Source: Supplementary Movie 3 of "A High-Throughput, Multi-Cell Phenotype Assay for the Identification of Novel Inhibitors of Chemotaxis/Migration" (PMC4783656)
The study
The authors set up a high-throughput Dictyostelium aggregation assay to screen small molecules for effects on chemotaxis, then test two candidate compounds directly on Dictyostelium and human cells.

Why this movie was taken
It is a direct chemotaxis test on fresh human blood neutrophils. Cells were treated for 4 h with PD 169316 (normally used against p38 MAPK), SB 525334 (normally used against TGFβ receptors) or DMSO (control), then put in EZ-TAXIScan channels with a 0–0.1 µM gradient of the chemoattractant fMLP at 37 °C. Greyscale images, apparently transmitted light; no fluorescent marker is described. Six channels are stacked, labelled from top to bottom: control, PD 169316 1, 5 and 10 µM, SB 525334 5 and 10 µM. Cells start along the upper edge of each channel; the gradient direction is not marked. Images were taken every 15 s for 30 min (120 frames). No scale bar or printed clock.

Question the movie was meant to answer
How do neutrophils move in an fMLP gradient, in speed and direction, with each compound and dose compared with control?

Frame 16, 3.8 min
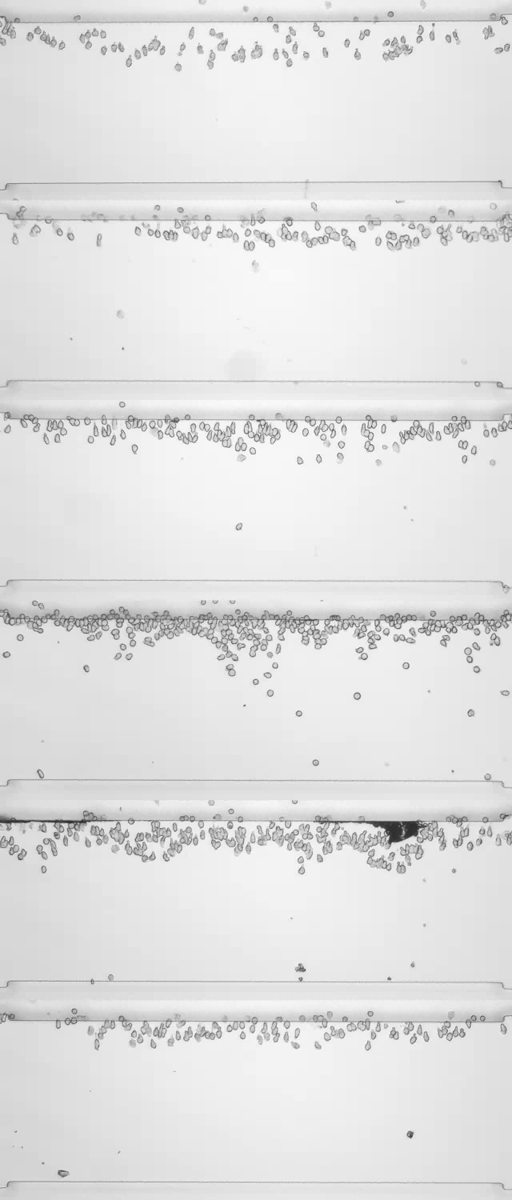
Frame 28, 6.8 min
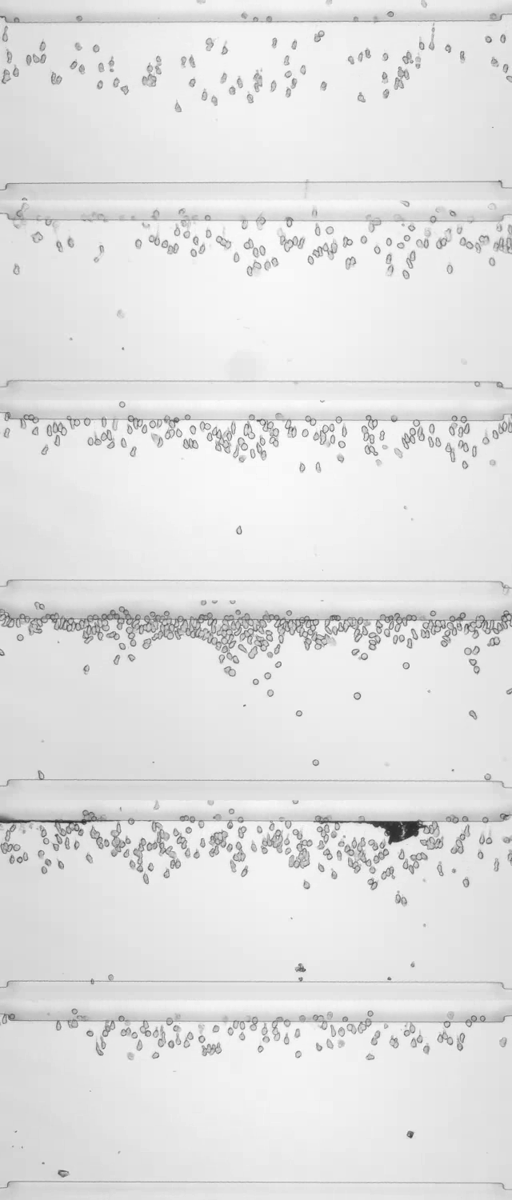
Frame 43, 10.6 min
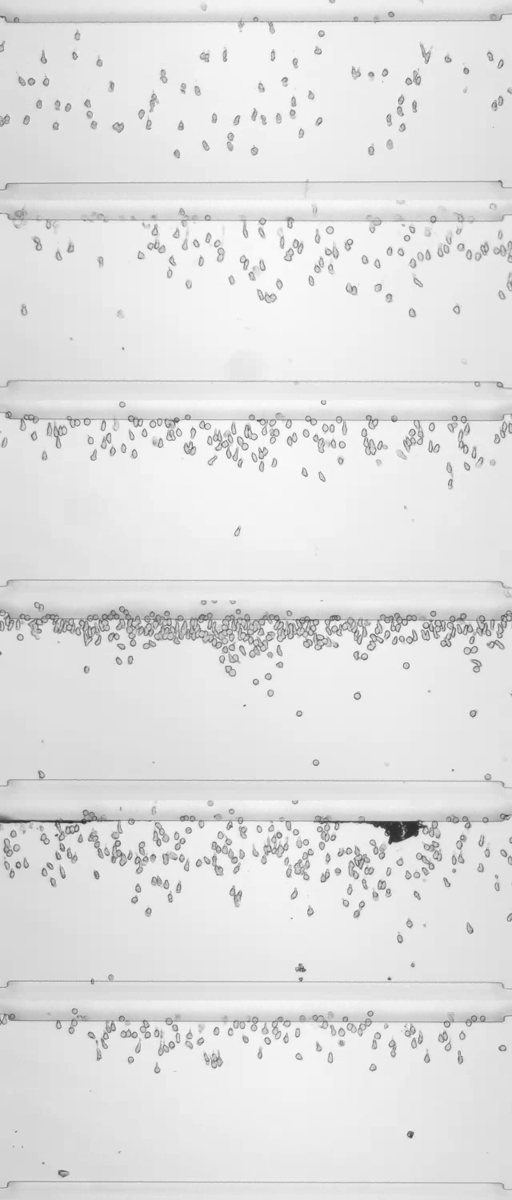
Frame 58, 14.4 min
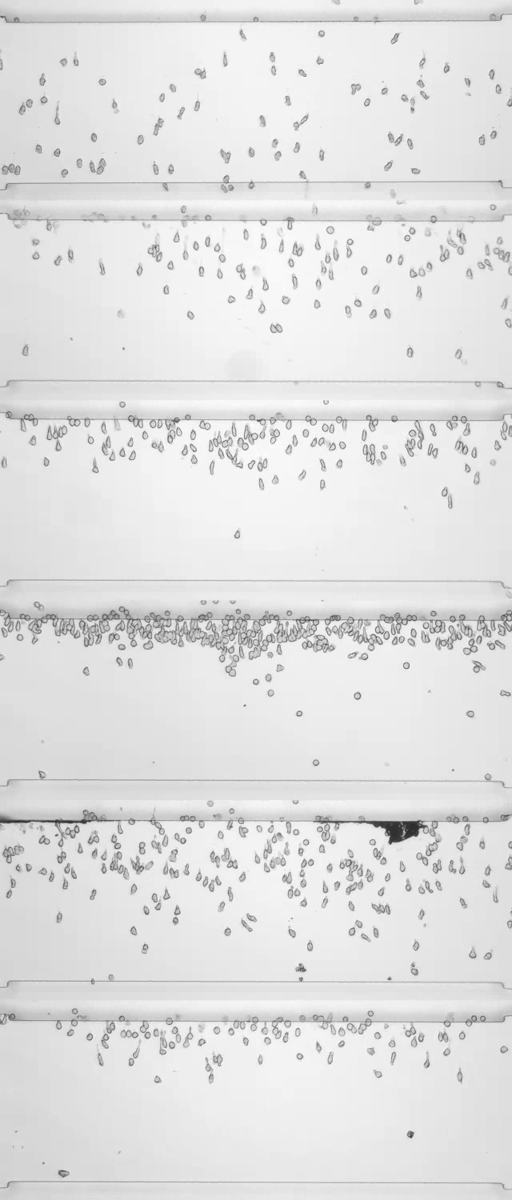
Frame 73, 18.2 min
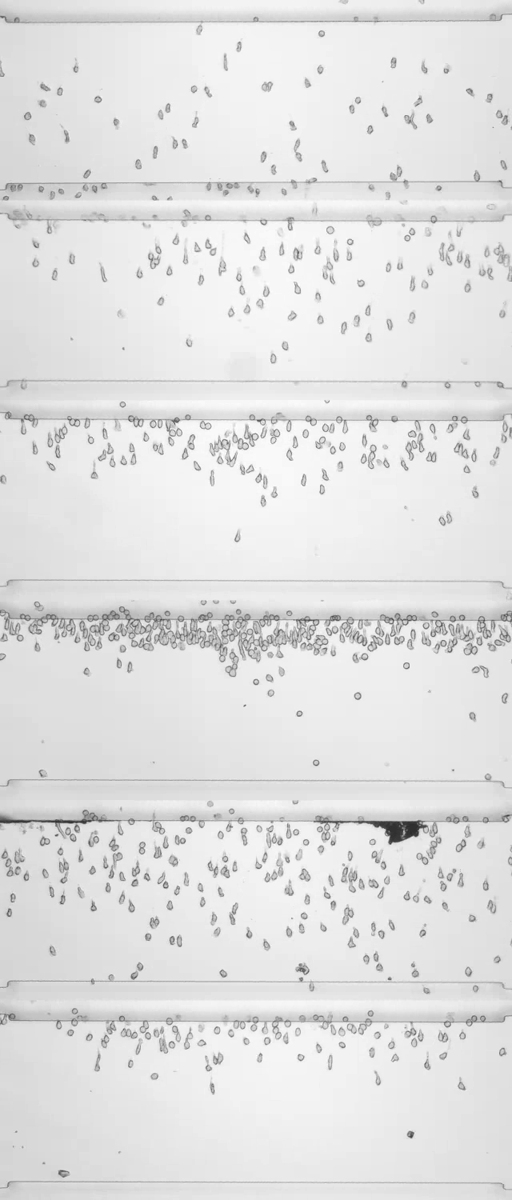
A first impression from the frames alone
Front-rear polarity persists for about 20 min after travel has stopped. Seen: many cells keep a broad front down-channel and a narrow tail toward the start, and some change shape in place, while net movement is almost nil. Established: neutrophil travel needs protrusion, traction and rear retraction together. Inference: directional sensing and cortical activity remain while force transmission or rear release fails. An arrested shape could also be a passive remnant in rigid or injured cells, but the reshaping argues against this in at least some cells.

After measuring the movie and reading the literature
Stalled neutrophils: a few keep tails, most do not
In the one channel with 10 µM SB 525334, white blood cells start toward the attractant and stall one after another; about half of the still cells that could be checked keep changing shape in place, but only 3 of 11 clearly keep a tail pointing back to the start.

A crawling neutrophil must push its front out and pull its rear free. The first reader proposed that in 10 µM SB 525334 cells keep front and rear for about 20 minutes after stopping, implying sensing without traction or rear release. The tests that would decide the cause (viability dye, adhesion or myosin markers, gradient readout, gradient reversal) cannot be run on this movie. The one that could be run came out against general rear tethering: a fixed tail tip with an advancing body was clear in 1 of 9 moving isolated cells.

The arrest is real. Of 24 paired tracks, 19 halt by the end, from a median 3.72 to 0.05 µm/min. They begin about as fast as cells at half the dose (2.55 vs 2.60 µm/min). A broader count gives 27 of 39 halted here, against 3-7 in four other channels and 17 of 58 in PD 10 µM; those samples lose fast cells. But the timing in the claim is wrong: cells reach 90% of their travel at a median of 12.1 minutes, the last at 22.7, and the leader goes on to about 20 minutes.

Tails point to the start when present (72% up, 2% down), but are commoner in moving windows and occur in control too. Of 11 isolated still cells, 3 clearly keep a tail, two of them beside neighbours. Some clustered teardrops also stay fixed.

Reshaping in place is real: with position aligned, 6 of 11 still cells change shape more than immobile ledge cells. This supports the first reader and overturns my own earlier reading that still cells are quiet. It does not show directed protrusion: edge flicker had no front bias (1.02).

So the observation is partly confirmed and its cause cannot be told. My best account, at 0.5, is that cells lose directed travel at different times and that most tails are left from earlier or slow migration. A failing gradient in this one channel is a serious rival: 9 of 39 late cells drift backward and one cell shuttles back and forth.

The nearest paper opened, PMC9630475, reports oriented, slow, elongated human neutrophils with failed uropod retraction in this same device. What remains as new is only the delayed arrest time course with this compound, in one run. Source Fig. 5A shows the stall as piled-up late circles and Fig. 5B averages over it; Fig. S2B shows tails. The passages read mention neither.

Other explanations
1. Gradient loss or uneven fMLP in this channel. For: one channel; 9 of 39 late cells drift backward faster than 0.3 µm/min; one cell shuttles with a period of about 5.3 min; cells round up. Against: of nine moving isolated cells, most still go down-channel. About 0.25. It can coexist with the account above.
2. Intact sensing with failed traction or rear release (first reader). For: 3 of 11 still cells tailed and reshaping; tails aligned; one tethered cell. Against: 8 of 11 without a kept tail; fixed tip in only 1 of 9 moving cells; lower-to-upper edge flicker 1.02 in the still group, which included 4 debris items. About 0.1 for most cells; possible for a few.
3. Injury or death. For: 3 of 11 still cells no more active than immobile ledge cells; 4 h drug. Against: same cells migrated earlier and 6 of 11 reshape. The ATP plot showing little toxicity is Dictyostelium (Fig. 4B). About 0.1.
4. Ordinary trailing tails: explains their direction (present in control), not the arrest.

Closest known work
Nearest: PMC9630475 (opened in passages): human neutrophils in EZ-TAXIScan toward fMLF orient normally but slow and elongate through failed uropod retraction after H. pylori; blebbistatin and Y-27632 similar. Same: device, cell, attractant, poor travel with orientation and tails. Differs: there elongation and failed retraction dominate; here most still cells have no kept tail and retraction does occur.
PMC3808352 (passages): filamin-A-null mouse neutrophils, normal polarity, no rear retraction. Resembles at most the single tethered cell.
PMC3882058 (passages): PF1052 makes mouse neutrophils round and non-motile in the same device. Resembles the round group.
PMC3897492 (passages): oscillating neutrophils in opposing gradients; resembles one cell here.
Left as new: only the time course, a delayed cell-by-cell arrest with this compound.

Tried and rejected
Withdrawn after checking: 'still cells are quiet' (unaligned brightness SD, a check, is confounded by movement; aligned measure gives 6 of 11 above the immobile cells). Withdrawn: 'outer cells are held by a fixed rear' (1 of 9). Not used: tail-up index (dark edge bias); automatic oscillation hits, whose lags mostly lie near 8 min, close to the smoothing scale; tail length for track 33, which merges with a neighbour. Stage drift excluded. Isolation left 11 still cells, two with near neighbours, and excludes clusters. Shape was not compared between doses because other channels' still samples are small and include debris.

